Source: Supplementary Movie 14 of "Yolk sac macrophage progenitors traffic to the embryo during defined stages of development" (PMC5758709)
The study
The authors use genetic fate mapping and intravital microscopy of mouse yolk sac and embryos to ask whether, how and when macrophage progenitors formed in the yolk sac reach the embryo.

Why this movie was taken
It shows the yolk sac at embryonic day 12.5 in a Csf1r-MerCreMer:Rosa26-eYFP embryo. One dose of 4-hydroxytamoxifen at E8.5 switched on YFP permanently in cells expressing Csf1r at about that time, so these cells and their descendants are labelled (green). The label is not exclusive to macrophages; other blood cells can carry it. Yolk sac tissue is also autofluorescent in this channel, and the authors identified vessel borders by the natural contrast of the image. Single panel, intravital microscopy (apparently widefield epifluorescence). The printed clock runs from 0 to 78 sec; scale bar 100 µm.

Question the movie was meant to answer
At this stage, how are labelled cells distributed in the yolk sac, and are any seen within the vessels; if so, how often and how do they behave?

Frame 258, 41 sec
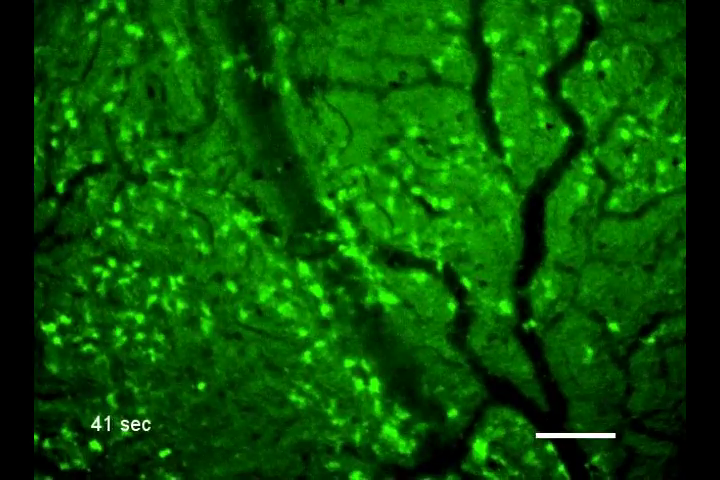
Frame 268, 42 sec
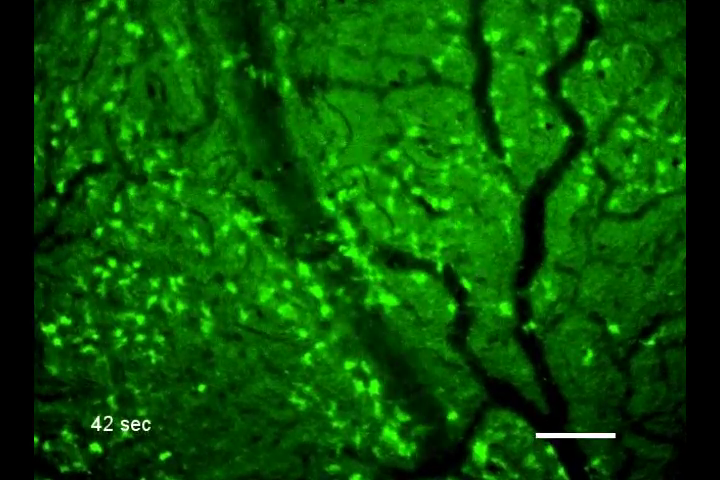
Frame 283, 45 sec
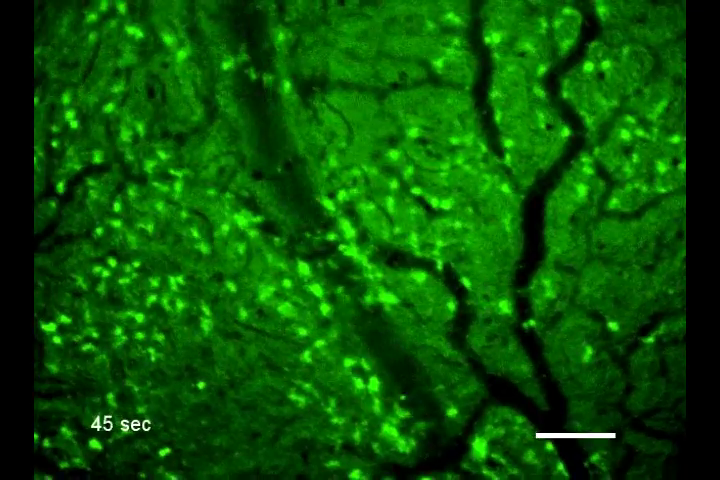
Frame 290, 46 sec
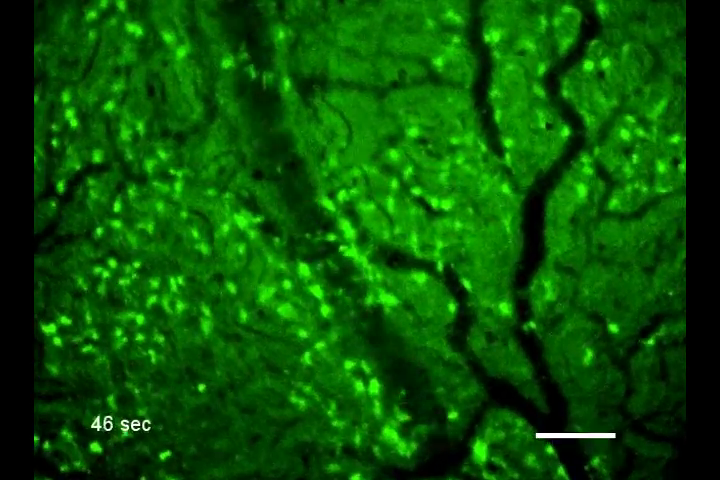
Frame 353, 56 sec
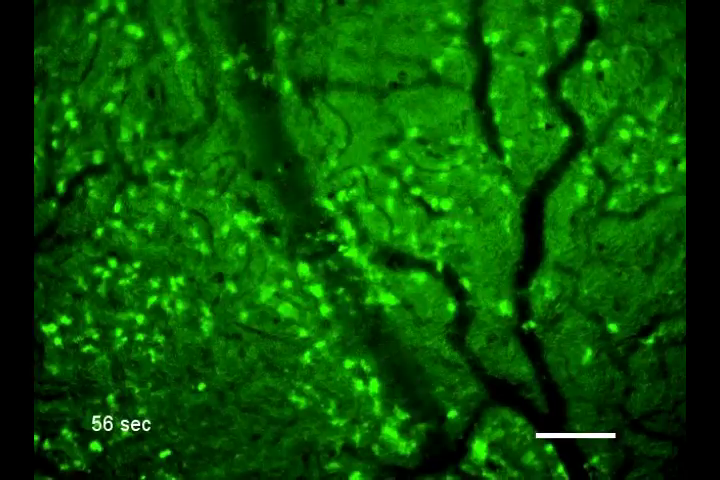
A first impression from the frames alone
A circulating labelled cell brakes at the wall, nearly stops for about 1.5 s, then rejoins the flow. Frames and notes: a compact YFP body about 8 µm across enters at about 180 µm/s and moves only about 5 µm in roughly a second. It then leaves at about 200 µm/s in the same direction. Vessel shading changes beside it during the pause. The first and third labelled cells pass this stretch without stopping. Inference: transient tethering or rolling on endothelium, at a site next to many resident labelled cells, so wall contact would persist at E12.5. A slow near-wall layer, a side eddy or a brief pause in blood flow could also explain it. One cell cannot show site preference.

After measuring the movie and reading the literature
One flowing blood cell briefly stalls, then leaves
In one 12.5-day mouse yolk sac, one small labelled cell carried by the blood slowed beside a vessel edge, stayed almost still for one to two seconds and was swept on; a brief stick-and-release on the wall is the likeliest reading, but the movie cannot prove that the blood beside it kept moving.

One labelled cell, of five objects followed in four passages through this stretch in one embryo, stalls and then leaves. That much is seen. That it stuck to the vessel wall is not shown: there is no endothelial label, depth section or tracer, and the movie cannot settle whether the neighbouring blood kept moving.

The movie holds about 196 source images, one per 0.40 s. The cell arrives at about 150 µm/s, slows to about 60, and occupies nearly the same place in four successive source images (283, 285, 288, 290), creeping at 2-15 µm/s. It then leaves downstream at about 200 µm/s. The stop lasted 1.2 to 2 s. Nothing else bright appears there during the movie, and a detector finds no comparable event elsewhere. The other four objects do not stop.

Flow tests pull both ways. In the downstream part of the vessel, texture shifts of 74, 124 and 82 px per image suggest moving blood, but none of the three pause intervals is significant. In the lower lumen, uncorrected texture stayed unusually similar at zero shift (0.50, p=0.01), as slowed blood would look. That similarity vanished after registering the tissue and masking the cell. The tissue had jumped 1.5-2 px as the cell arrived, so I think the raw result is an artefact, but several settings changed together. The cell looks marginal in the lumen by eye, yet in straightened coordinates it lies only about half to two-thirds of the way to the edge.

A brief tether or short roll is the best reading, at about even odds. Lodging, a slow wall layer, a change in flow, or a mislinked cell remain. The label also marks other blood cells, so identity is open. Nearness to resident cells is no evidence of preference.

The behaviour type is known. The paper reports rolling at E9.5-E10.5 and transient re-adhesion in Movie 2; Fig 6 counts, but does not describe, circulating cells in this line at E12.5. In Movie 13 (E10.5, same line) I measured one cell translating at 15 µm/s; in Movie 12 (E12.5) one slow cell may lie outside a vessel. Surgery alone can induce rolling in these vessels, and neutrophil rolling there is weak early in gestation. What remains new is one short stall at E12.5. Fast confocal imaging with an endothelial label and plasma tracer would decide.

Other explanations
1. Mechanical lodging, slow near-wall layer, eddy or branch mouth at the lower bend: 25%. For: position near the bend. Against: other cells pass unhindered, one at a similar lateral offset, but their depth is unknown.
2. Slowing or pause of blood itself, local or whole-vessel: 12%. For: raw zero-shift correlation during the pause. Against: upper texture shifts (not significant singly) and the corrected correlations. At 0.40 s per image heartbeat is not resolved, and no clear periodicity was found. Other cells passing at other times do not argue against this rival.
3. Two different cells, or a cell outside the lumen: 8%. Against: one isolated object per image on a continuous path; but arrival at 280 is close to a resident cell.
4. Tissue movement: 5%. The lower field jumps at frame 283, just as the cell arrives. Too small to imitate the stall, though it could have caused wall contact.

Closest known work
PMC5758709, the source (opened): nearest. Same tissue and behaviour type, rolling and temporary re-adhesion, at E9.5-E10.5. What is left is one shorter event at E12.5 in the pulse-labelled line, with adhesion unproven.
PMC7858264 (opened at keyword passages): fetal intravital guide; surgery alone causes some rolling and adherent leukocytes in yolk sac vessels, more with gestational age.
PMC5078115 (opened at keyword passages): review; neutrophil rolling and adhesion in yolk sac vessels strongly reduced early, rising through gestation.
PMC3713423, the primary study behind that: could not be opened, so it may already contain comparable cases.

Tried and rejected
Flow during the pause: upper texture shifts moving-like but 0 of 3 intervals significant. Raw lower zero-shift correlation pointed to slowed blood; it vanished after registration and masking, and I attribute it to tissue jump and the cell itself, by inference. Heartbeat periodicity: no clear peak. Second hesitation at 295-298: undecidable. Stop-and-release in Movies 12 and 13: not found. Six literature searches returned no E12.5 report of this event. No calls remained for further tests after the first hand-in.

